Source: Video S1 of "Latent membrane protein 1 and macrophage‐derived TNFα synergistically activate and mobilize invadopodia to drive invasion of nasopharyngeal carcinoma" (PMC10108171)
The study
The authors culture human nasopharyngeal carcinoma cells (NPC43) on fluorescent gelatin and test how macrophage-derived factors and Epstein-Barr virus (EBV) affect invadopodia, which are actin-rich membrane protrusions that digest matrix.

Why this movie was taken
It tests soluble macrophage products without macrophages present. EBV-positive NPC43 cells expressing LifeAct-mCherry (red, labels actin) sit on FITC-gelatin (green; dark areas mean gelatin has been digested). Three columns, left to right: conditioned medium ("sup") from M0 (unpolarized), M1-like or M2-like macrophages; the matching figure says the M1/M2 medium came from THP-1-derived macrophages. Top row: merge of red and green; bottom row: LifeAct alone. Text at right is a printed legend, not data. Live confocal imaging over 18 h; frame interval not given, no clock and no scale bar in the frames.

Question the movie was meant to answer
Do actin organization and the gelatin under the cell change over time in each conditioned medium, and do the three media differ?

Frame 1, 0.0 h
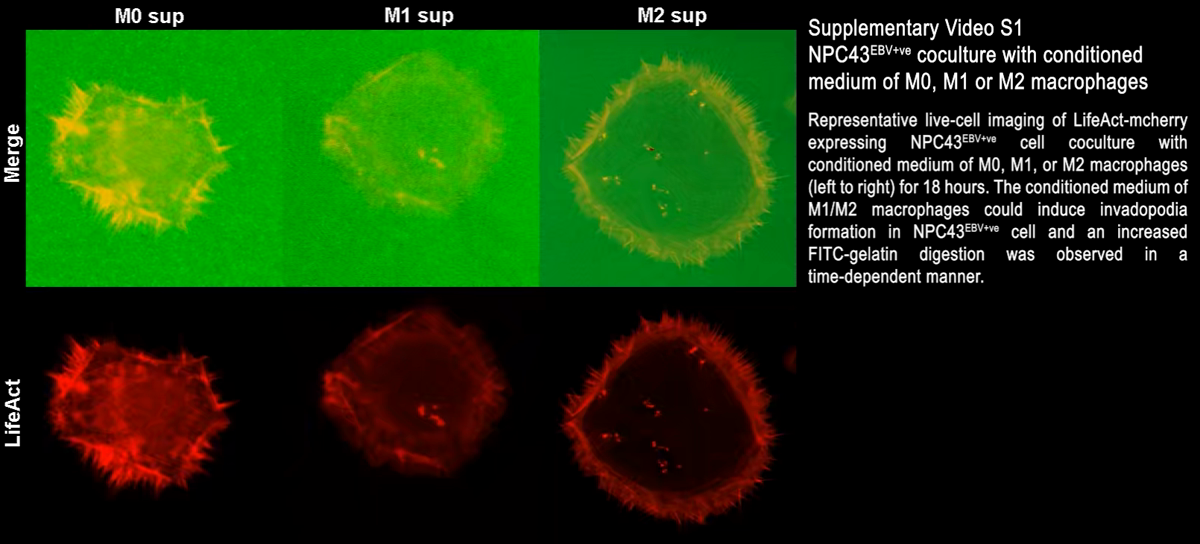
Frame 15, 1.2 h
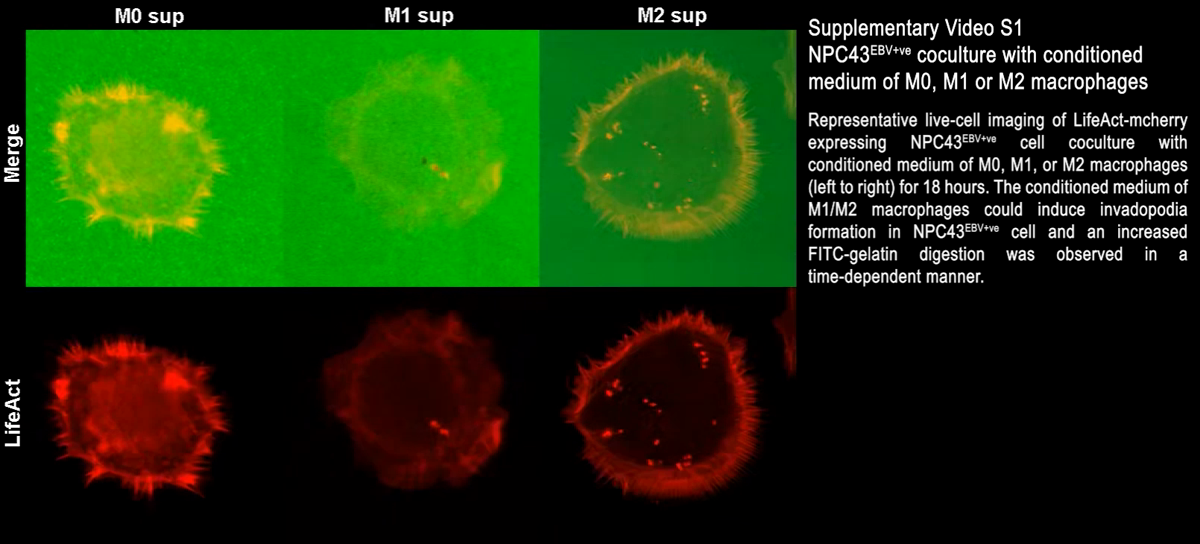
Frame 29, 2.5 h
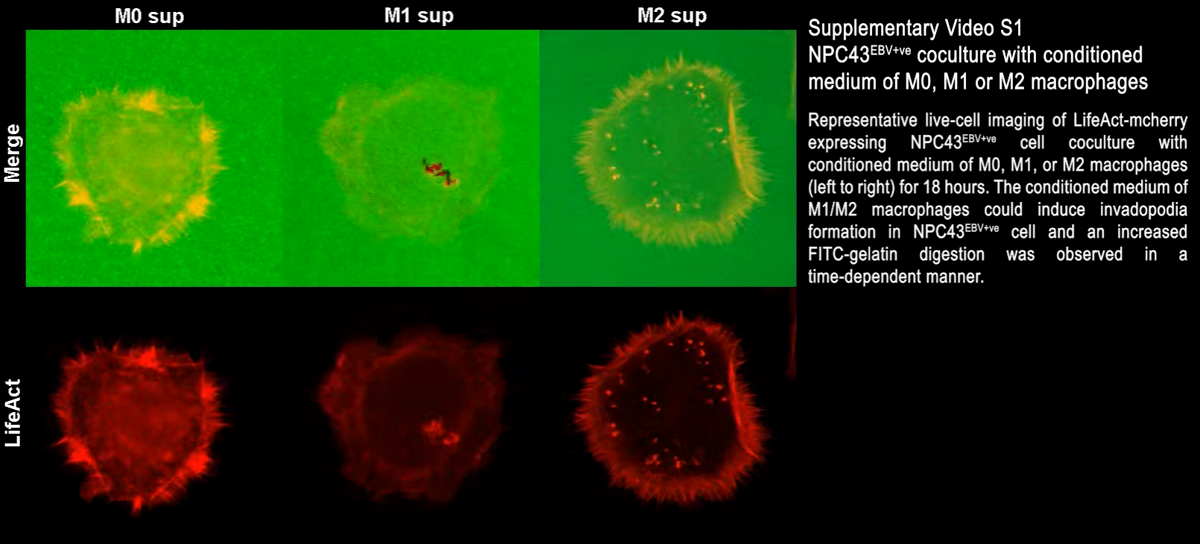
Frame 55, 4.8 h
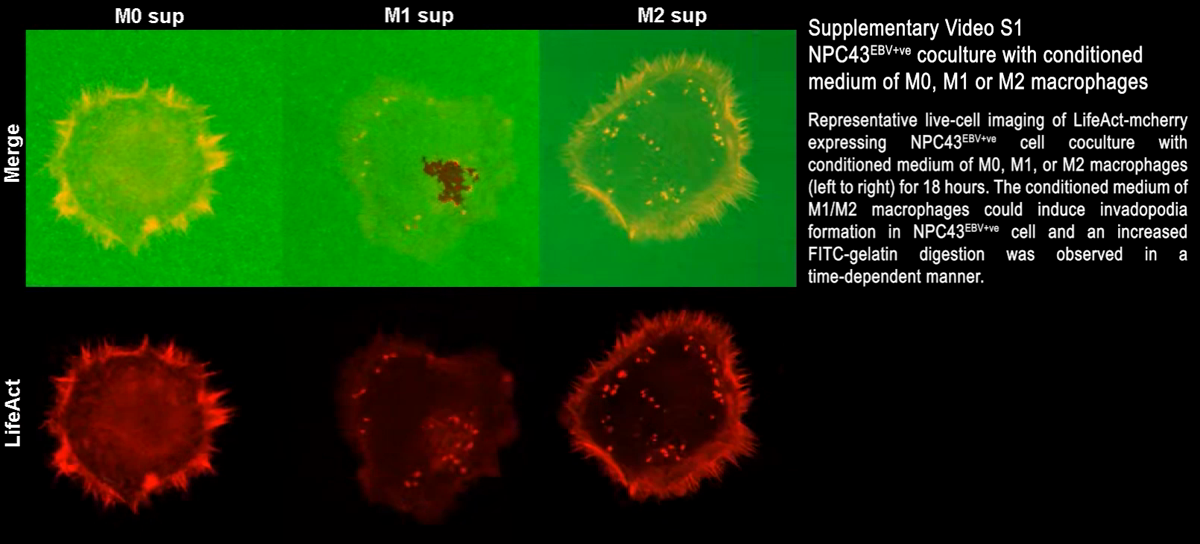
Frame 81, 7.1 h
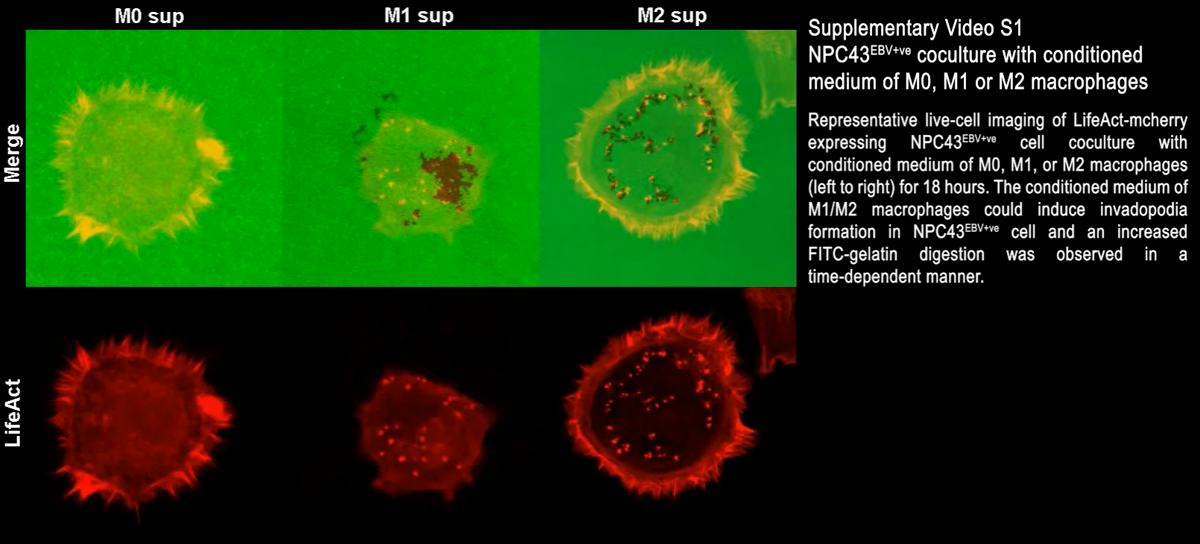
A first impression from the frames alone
Delay from actin core to detectable hole shortens from hours to about one hour. Frames: puncta present from the start stand over nearly intact gelatin until holes become clear at about 5.6 h, whereas the sets that gather at about 9.4-9.8 h and about 14.3 h show holes in roughly an hour. Established: MT1-MMP delivery is a late step in invadopodium maturation. Inference: a slow cell-wide priming step, such as protease synthesis or surface delivery, may be needed once, after which new cores mature quickly. The first delay is only a lower bound because those cores predate filming, and individual early puncta may have turned over.

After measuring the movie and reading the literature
Actin dots wait hours before digestion begins
In one of the two digesting cancer cells in this film, actin dots sat for about six hours on matrix that was almost intact, then holes began in most parts of the cell and later dots made holes in roughly an hour; the other digesting cell showed the opposite, with its later dots slower.

Invadopodia form in steps: an actin core assembles, then protease arrives and matrix is cut (established). The first reader proposed that in the M2-medium cell the delay fell from hours to about one hour because the cell needs priming once.

What could not be tested comes first. No protease is imaged, nothing was blocked, and the time of medium addition is unknown. The only replicate, the M1 cell, went against the idea. The shortening is therefore seen in 1 of 2 digesting cells.

In the M2 cell it is real. Cores are present from the first frame, yet holes stay near noise until about 5 h and then rise roughly twentyfold by 7.6 h, while cores about double. Median wait from core birth to hole falls from 6.2 h for births in the first hour to 1.5 h at 4-5.5 h and 0.85 h at 7-9 h; late bins hold only 3-4 cores each, and the last is slower, 1.8 h. Cores under one hour old dug no holes in 632 core-frames before 6 h and ten in 177 after. Sets in fresh areas dug in about 0.6-1.3 h by eye.

Focus is the obvious artefact, since a central hole fades and returns. If focus alone hid early holes, sites used early and left should later appear holed. Sites used at 0-4 h scarcely do; sites used at 4-5 h do in part (22-29%), so some early loss was slow or hidden. First hole pixels appear at 5.8-6.4 h in 9 of 11 regions, though region medians spread over 6.3-7.5 h.

The observation needs correcting. One central core had dug by 0 h, and two specks are visible at 4.5 h in Figure 1C. Of 11 tracks present at the start, 7 end within 2.5 h; most early dots are successive mobile cores, not one long-waiting set.

In the M1 cell, births at 3-5 h dug in 11 of 16 cases, median 1.2 h; births at 6.5-10 h dug in only 3 of 16, waiting over 6 h, with dots visibly on intact gelatin. A single lasting switch is not general; local control or lost competence is needed. Five other movies cannot settle it.

The source paper displays the lag in Figure 1C and a slow population start in 1D, with no per-core delay in the text I read or Figure 2. Core-before-protease maturation is known (abstracts). What remains is a modest new case in one cell, cause unknown.

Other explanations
1. Focus or display reveal. FOR: central hole flickers, background rises before 4.3 h, 4-5 h sites darken after being left. AGAINST: 0-4 h sites stay intact; separate FITC clean at 4.5 h except two specks. About 12% as the main cause.
2. Early cores move or turn over before finishing. FOR: median track 1.4 h, displacement 4-12 px. AGAINST: later births live no longer (1.2-1.5 h), and equal-age cores differ before and after 6 h. About 10% alone; contributes.
3. Slow additive loss crossing a threshold. FOR: gradual trend, faint early darkening. AGAINST: never-visited sites dig in about 1 h; trend holds at 10, 15 and 25% loss. About 13%.
4. Local, site-by-site control rather than a lasting whole-cell switch. FOR: M1 cell, 15% loss: births at 3-5 h dug 11/16, median 1.2 h; 5-6.5 h 5/9, 3.2 h; 6.5-8 h 2/10, 8.2 h; 8-10 h 1/6, 6.4 h; 10-13 h 2/5, 4.7 h; 13-17 h 4/9, 3.0 h. At 10% loss the 6.5-10 h births still wait 3.7-6.8 h. AGAINST: near-synchronous start in M2. This is the stronger account once both cells are counted, and can coexist with the M2 onset.

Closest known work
Nearest paper opened: PMC10108171 (source). Same cell; the lag can be seen in Fig 1C and a population lag in 1D. Left as new: per-core delay against birth time, the age-matched comparison, and the contrary M1 result.
PMC4103095 (opened by keyword only, no match for lag, delay or onset): automated analysis of single invadopodia in live cells; same type of measurement; whether it covers delay is unknown to me.
Search abstracts only, not opened: PMC3325185 (MT1-MMP supply and turnover at single invadopodia; same protease-limited idea), PMC5099927 and PMC5955141 (precursors mature into degrading structures; molecular perturbations, not time after stimulus), PMC8445963 (TC10 needed for MT1-MMP surface exposure; possible mechanism).
My three searches were short, so absence of this timing from print is not established.

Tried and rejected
Focus reveal: rejected as main cause by the abandoned-site test for 0-4 h sites, though 4-5 h sites gave an intermediate result. An earlier, looser version of that test allowed revisits between and gave 0.22-0.36 holed at 7.5 h for 0-4.5 h sites; excluding revisits lowered it. Drift: at most about 2 px after 6 h; not measured before. Turnover: effect survives age matching. Threshold: trend holds at 10, 15, 25%; the 13-16 h bin is slower at all three. Replication in the M1 cell: failed, reversed after 5 h; segmentation near its rim is harder, but images agree. Discarded: a border 'region' in a check.

